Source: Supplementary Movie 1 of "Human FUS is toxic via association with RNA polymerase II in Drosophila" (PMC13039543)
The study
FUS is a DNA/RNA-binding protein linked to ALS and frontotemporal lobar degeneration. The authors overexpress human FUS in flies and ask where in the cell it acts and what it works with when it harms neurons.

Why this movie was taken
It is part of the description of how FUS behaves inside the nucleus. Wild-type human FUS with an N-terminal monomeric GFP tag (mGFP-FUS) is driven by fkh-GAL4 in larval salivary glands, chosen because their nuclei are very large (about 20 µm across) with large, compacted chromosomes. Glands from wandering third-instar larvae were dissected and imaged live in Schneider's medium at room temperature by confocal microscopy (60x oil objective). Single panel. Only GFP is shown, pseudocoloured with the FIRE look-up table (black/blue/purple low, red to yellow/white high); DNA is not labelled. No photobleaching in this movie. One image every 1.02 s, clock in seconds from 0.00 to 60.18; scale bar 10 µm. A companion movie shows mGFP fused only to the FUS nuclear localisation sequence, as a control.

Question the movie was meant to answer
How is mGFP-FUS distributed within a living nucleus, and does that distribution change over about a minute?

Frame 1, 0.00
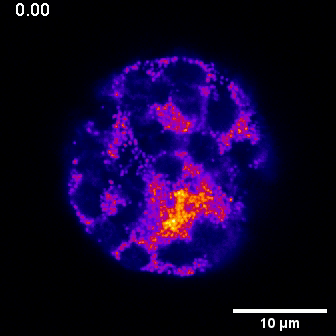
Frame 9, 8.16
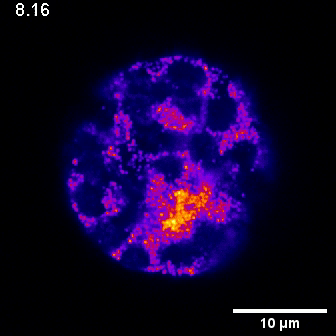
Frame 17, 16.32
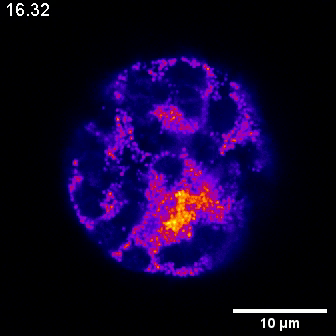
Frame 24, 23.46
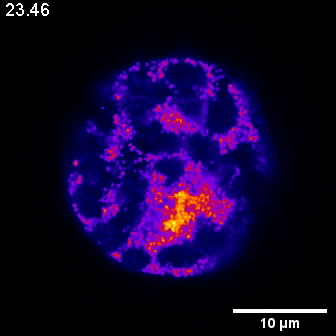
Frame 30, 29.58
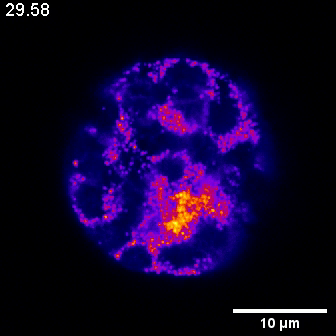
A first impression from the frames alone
The space between puncta looks darker than the excluded domains. Seen: where puncta are well separated, the gaps between them look almost black, while the interiors of several excluded domains keep a faint even haze. If chromosomes simply excluded FUS and the channels held dissolved FUS plus assemblies, the opposite order would be expected. Inference: almost all FUS in these channels may be in assemblies, leaving little dissolved protein, while chromosomes retain a weak bound or diffuse fraction. Out-of-focus haze over the domains, or sharpening that carves dark halos around bright spots, could give the same picture.

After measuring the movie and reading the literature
Dark gaps between FUS dots: mostly local haze
Gaps between glowing FUS dots are darker than some dot-free regions and brighter than others, and brighter than all seven measured in a second nucleus, so they do not by themselves show where dissolved FUS is.

What could not be tested comes first: there is no DNA label, z-stack or raw data, so which light is out of focus and which is FUS in place is inferred, from two FUS nuclei.

The first reader saw nearly black spaces between FUS puncta beside excluded domains with a faint haze, and suggested that channels hold little dissolved FUS while chromosomes keep some.

I turned the FIRE colours back into intensity and measured pixels away from any punctum. In the sparse channel the local effect is there: 13.3 levels against 15.5 in its small neighbour, darker in 49 of 60 frames. At the margin the named large domain is not consistently brighter (gap darker in 25 of 48 frames). 'Almost black' overstates it; gaps are mostly 8-15 levels and distant cytoplasm is 0.2.

As a rule it is weak. Of 13 excluded domains, 6 are on average brighter than the sparse gap, only 2 by more than one level. The margin gap is lower than 9 of 13, which counts for the reader and which I cannot explain: distance to the nuclear edge does not predict domain brightness. Nucleus-wide, gaps are slightly brighter than domains. In Movie 3, gaps beat 7 of 7 never-visited regions, in a compressed, clipped file. An imposed dark floor is recovered by the method.

Halos from filtering are not seen: light falls smoothly around puncta and brighter puncta have brighter surrounds. Unequal haze fits best. Domains nearer the brightest FUS mass are brighter (rho -0.64, 13 domains), and the two clearly brighter than the sparse gap are the two nearest it. Against this, a haze model failed on held-out domains, and the small domain brightens away from the mass. Some dark places are partly fixed, suggesting structure. I give this explanation 60%.

The dissolved fraction stays open. The floor is about half the zone mean, so darkness alone cannot show that nearly all FUS is assembled. After one bleach in Movie 3 the centre is at 0.3%, then 1.4% four frames later, refilling from the edge. A small or recaptured mobile pool fits; so do moving granules or tight binding.

The paper reports granules around chromosomes and exchange with a 30 s half-time. Neither the text read nor Fig. 3 nor Supplementary Fig. 2 measures light between puncta. The nearest paper opened follows diffuse BRM kept out of compact polytene bands. Raw two-colour stacks and correlation spectroscopy would settle it.

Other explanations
(1) First reader's: little dissolved FUS in channels plus a weak chromosome-held pool (about 15%). First half, for: after bleaching in Movie 3 the centre is 0.3% of its earlier level and only 1.4% four frames later, while the 8-11 px ring is 3.7%; all near 40% at the end: fits a small or strongly recaptured mobile pool. Against or non-specific: one bleach in one nucleus; granule movement or tight binding gives the same front; black level is clipped. In Movie 1 the floor is 46-51% of the zone mean, so up to about half the local light could be non-punctate. Second half: domain order fails in 7 of 13 (sparse) and in 7 of 7 regions of Movie 3. For it: margin lower than 9 of 13. (2) Sharpening halos (3%): none in Movie 1 or 3; no deconvolution in the Methods passages read. (3) FIRE display and perception alone (10%): makes 8-12 levels look black, but the small-domain difference survives inversion. (4) Real fixed structures such as chromosome fingers or thin depth in the zones, without haze (12%): partly stationary dark pixels fit; no DNA channel.

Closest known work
Nearest: PMC8352592 (passages read): live Drosophila salivary nuclei, GFP-BRM mostly nucleoplasmic and low in condensed bands; half-nucleus recovery largely complete in about 2 min. Same: protein outside compacted chromosome, measured live. Differs: BRM is diffuse, not granular. PMC11116469 (passages read): FET proteins form clusters in sub-saturated solution and are expected to in cells. Differs: in vitro. PMC12642399 (abstract only): import receptors remodel the dilute phase. PMC13039543 (source, opened): granules and exchange. Left as new: only a rough, single-nucleus measurement of gap light, and an edge-inward refill in one bleach; neither is a secure new finding.

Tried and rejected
Choosing gaps by darkness (biased), replaced by distance from puncta. First haze model with a 1.5 px kernel predicted itself; second, without domain light, had no held-out skill. An earlier comparison with six hand-boxed domains made the small domain look exceptional (13.5 v 8.5-11); the full set of 13 shows two others with nearly the same floor (13.45-13.5), so that claim was dropped. Edge dimming tested, not shown. Halos rejected. Movie 3 shows block compression and clipped background, so its low levels are approximate; its darkest 10% of gap pixels (9.2) are below 3 of 7 regions' medians. An eighth Movie 3 region (159,141) lay in the scale bar and was excluded.

